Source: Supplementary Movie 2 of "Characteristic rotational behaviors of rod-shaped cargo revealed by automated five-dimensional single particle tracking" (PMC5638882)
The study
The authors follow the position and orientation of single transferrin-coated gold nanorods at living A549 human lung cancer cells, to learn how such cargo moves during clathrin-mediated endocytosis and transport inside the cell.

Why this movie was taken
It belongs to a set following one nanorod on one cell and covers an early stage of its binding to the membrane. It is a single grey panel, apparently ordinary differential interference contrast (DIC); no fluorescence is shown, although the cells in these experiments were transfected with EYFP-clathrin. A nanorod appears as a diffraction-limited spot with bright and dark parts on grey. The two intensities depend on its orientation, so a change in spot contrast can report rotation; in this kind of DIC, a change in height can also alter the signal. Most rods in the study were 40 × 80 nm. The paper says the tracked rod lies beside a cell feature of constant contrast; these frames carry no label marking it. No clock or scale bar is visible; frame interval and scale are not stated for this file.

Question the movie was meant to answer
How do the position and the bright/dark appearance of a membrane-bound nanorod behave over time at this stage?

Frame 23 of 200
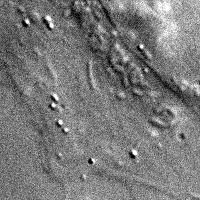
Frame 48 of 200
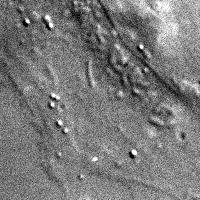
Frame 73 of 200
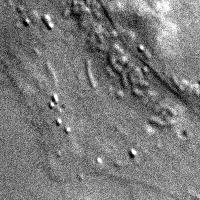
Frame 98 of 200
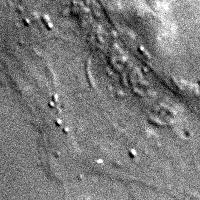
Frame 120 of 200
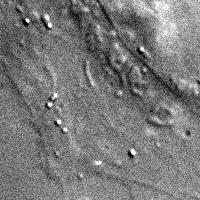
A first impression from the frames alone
The rod loses its directional travel around frame 105 while its rotation continues. Seen: between about frames 23 and 105 the rod advances roughly along one line toward the neighbour, with apparent resting places near frames 40-52 and 57-69. For the remaining ~95 frames it makes no further net advance and wanders in a zone about one spot width across, now mainly at right angles to the earlier path: sideways one way by 137-146, held through about 171, back by 188-200. Its contrast keeps flipping throughout. Inference: long-range travel can stop before rotation does, so a shallow cortical trap, an actin-bounded corral or an early receptor cluster may hold the rod's anchor while its links still let it swivel. This would be an intermediate between free creep and the later stage, where distance is held but contrast still flips. A single random walk can also pause by chance.

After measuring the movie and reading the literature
A spinning nanorod pauses its drift, then moves on
In one film of one receptor-bound gold nanorod on a lung cancer cell, the rod drifts nearly a micrometre across the membrane and then wanders in place for three seconds while still tumbling; by the next film it lies about 1.5-1.8 micrometres further on, so the pause was not its final stop.

Some tests come first because they could not be run. Movie 2 has no clathrin or actin image, no inhibitor was used, and the 21 s between this film and the next were not filmed. The cause of the pause is untested, and everything below rests on one rod and one track.

A transferrin-coated gold rod bound to a cell surface moves and tumbles before clathrin encloses it. The first reader saw it stop travelling near frame 105 while still flipping, and suggested a trap as a step between free motion and arrest.

The motion is seen. With drift removed, two position estimates show about 10 pixels (0.9 micrometre) of advance in frames 23-105 and almost none in the next 95. A drift-then-stop model is preferred over no drift (p = 0.01-0.02) and, more weakly, over steady drift throughout (p = 0.03-0.05); dropping the defocused frames does not change this. The stopping frame is uncertain, 56-148, and the track was chosen after viewing. A sideways shift of about 4 pixels occurs partly during defocus, so its quick part remains uncertain. Bright flipping does not slow; dark flips become somewhat smaller.

Whether the rod was trapped cannot be told. Free diffusion is not rejected after frame 105, but the test would find simulated confinement only 10-16% of the time. Steps are not shorter than before, whereas the arrested rod in Movie 3 has steps about ten times smaller in variance. Against that contrast, the spread along the path is the same in both. A loose, short-lived corral is as plausible as untrapped wandering.

The idea that this is the start of arrest is disfavoured. By Movie 3 the rod lies about 1.5-1.8 micrometres further on, measured against all six landmark patches, five of which agree closely. The authors date complete stop 21 s after this film and first show clathrin with the rod at 530.8 s. The renewed travel is inferred from end positions.

The source paper already plots this track in Fig. 3b and the flipping in Fig. 3c, and reports for 150 rods that rotation persists after translation is lost. A run, cluster and departure of another rod is plotted in Supplementary Fig. 11, but tissue drift kept me from confirming it as a repeat. Pauses with resumed motion are known for membrane-bound viruses.

What remains is a modest dating of a published trace. A useful test is continuous filming from binding to arrest, with clathrin alongside, over many rods.

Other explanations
1. Short-lived trap about 0.4 micrometre wide (corral or receptor cluster), later left: about 40%. For: no net advance; OU fits better by 2.6-2.7 log units; spread along the path as small as in Movie 3. Against: p = 0.13-0.14, uninformative at 10-16% power; step size not reduced, which a loose corral would also allow. Untested.
2. First step of the capture that ends in arrest: about 5%. Against: 1.5-1.8 micrometres of further displacement (6 of 6 patches); clathrin co-localisation is shown at 530.8 s, about 57 s later; flipping in Movie 3 is slower (lag-1 autocorrelation 0.7 against about 0.2). For: the 21 s gap was not filmed and clathrin was not imaged at frame 105.
3. Tracking, drift or focus artefact for the advance and plateau: about 5%. Against: two estimators, two references, result kept without the defocused frames, and the authors' own trace has the same shape. The sideways jump stays partly open.
4. One unbiased random walk throughout: about 5%; p = 0.01-0.02 against it, but post-hoc choice weakens this.

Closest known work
Nearest: PMC5638882 (source; opened). Same rod, same plotted track and the same general claim that translation is lost before rotation. Left as new: only the timing and testing of the drift loss within Movie 2, and the note that the rod lay 1.5-1.8 micrometres further on in Movie 3.
PMC2518865 (opened passages): papillomavirus particles on HeLa cells show confinement, random motion with transient confinement, directed runs and stationary periods after which motion resumes; viruses, no rotation readout.
PMC6354740 (opened passages): bacteria and microrods on lipid membranes, translation and rotation tracked together, binding-mediated rocking; artificial membrane.
PMC9841004 (opened passages): tiny gold nanorods tracked in position and orientation during uptake; no matching pause in the passages read.
PMC2952625 (search abstract only): transient confinement of a membrane channel; no rotation.

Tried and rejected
Stage drift: plateau kept after two references. Spot-shape bias: same result with two-lobe fit. Defocus: result kept with frames 121-144 removed. Random-walk spread ratio: mixed, p = 0.03-0.06 corrected; uncorrected post-hoc measures 0.002-0.004 are not relied on. Loss of short-time mobility: rejected. Slower bright flipping: not found (p = 0.09 for a rise); dark flips somewhat smaller. Withdrawn from my first report: free diffusion 'not rejected' as evidence against a trap (low power); Movie 9 as a repeat (tissue drift); 'four of six patches' corrected to five of six. Movie 3 as OU control: p = 0.04 only, so the test is weak even for an arrested rod. Not testable: clathrin or actin at frame 105.

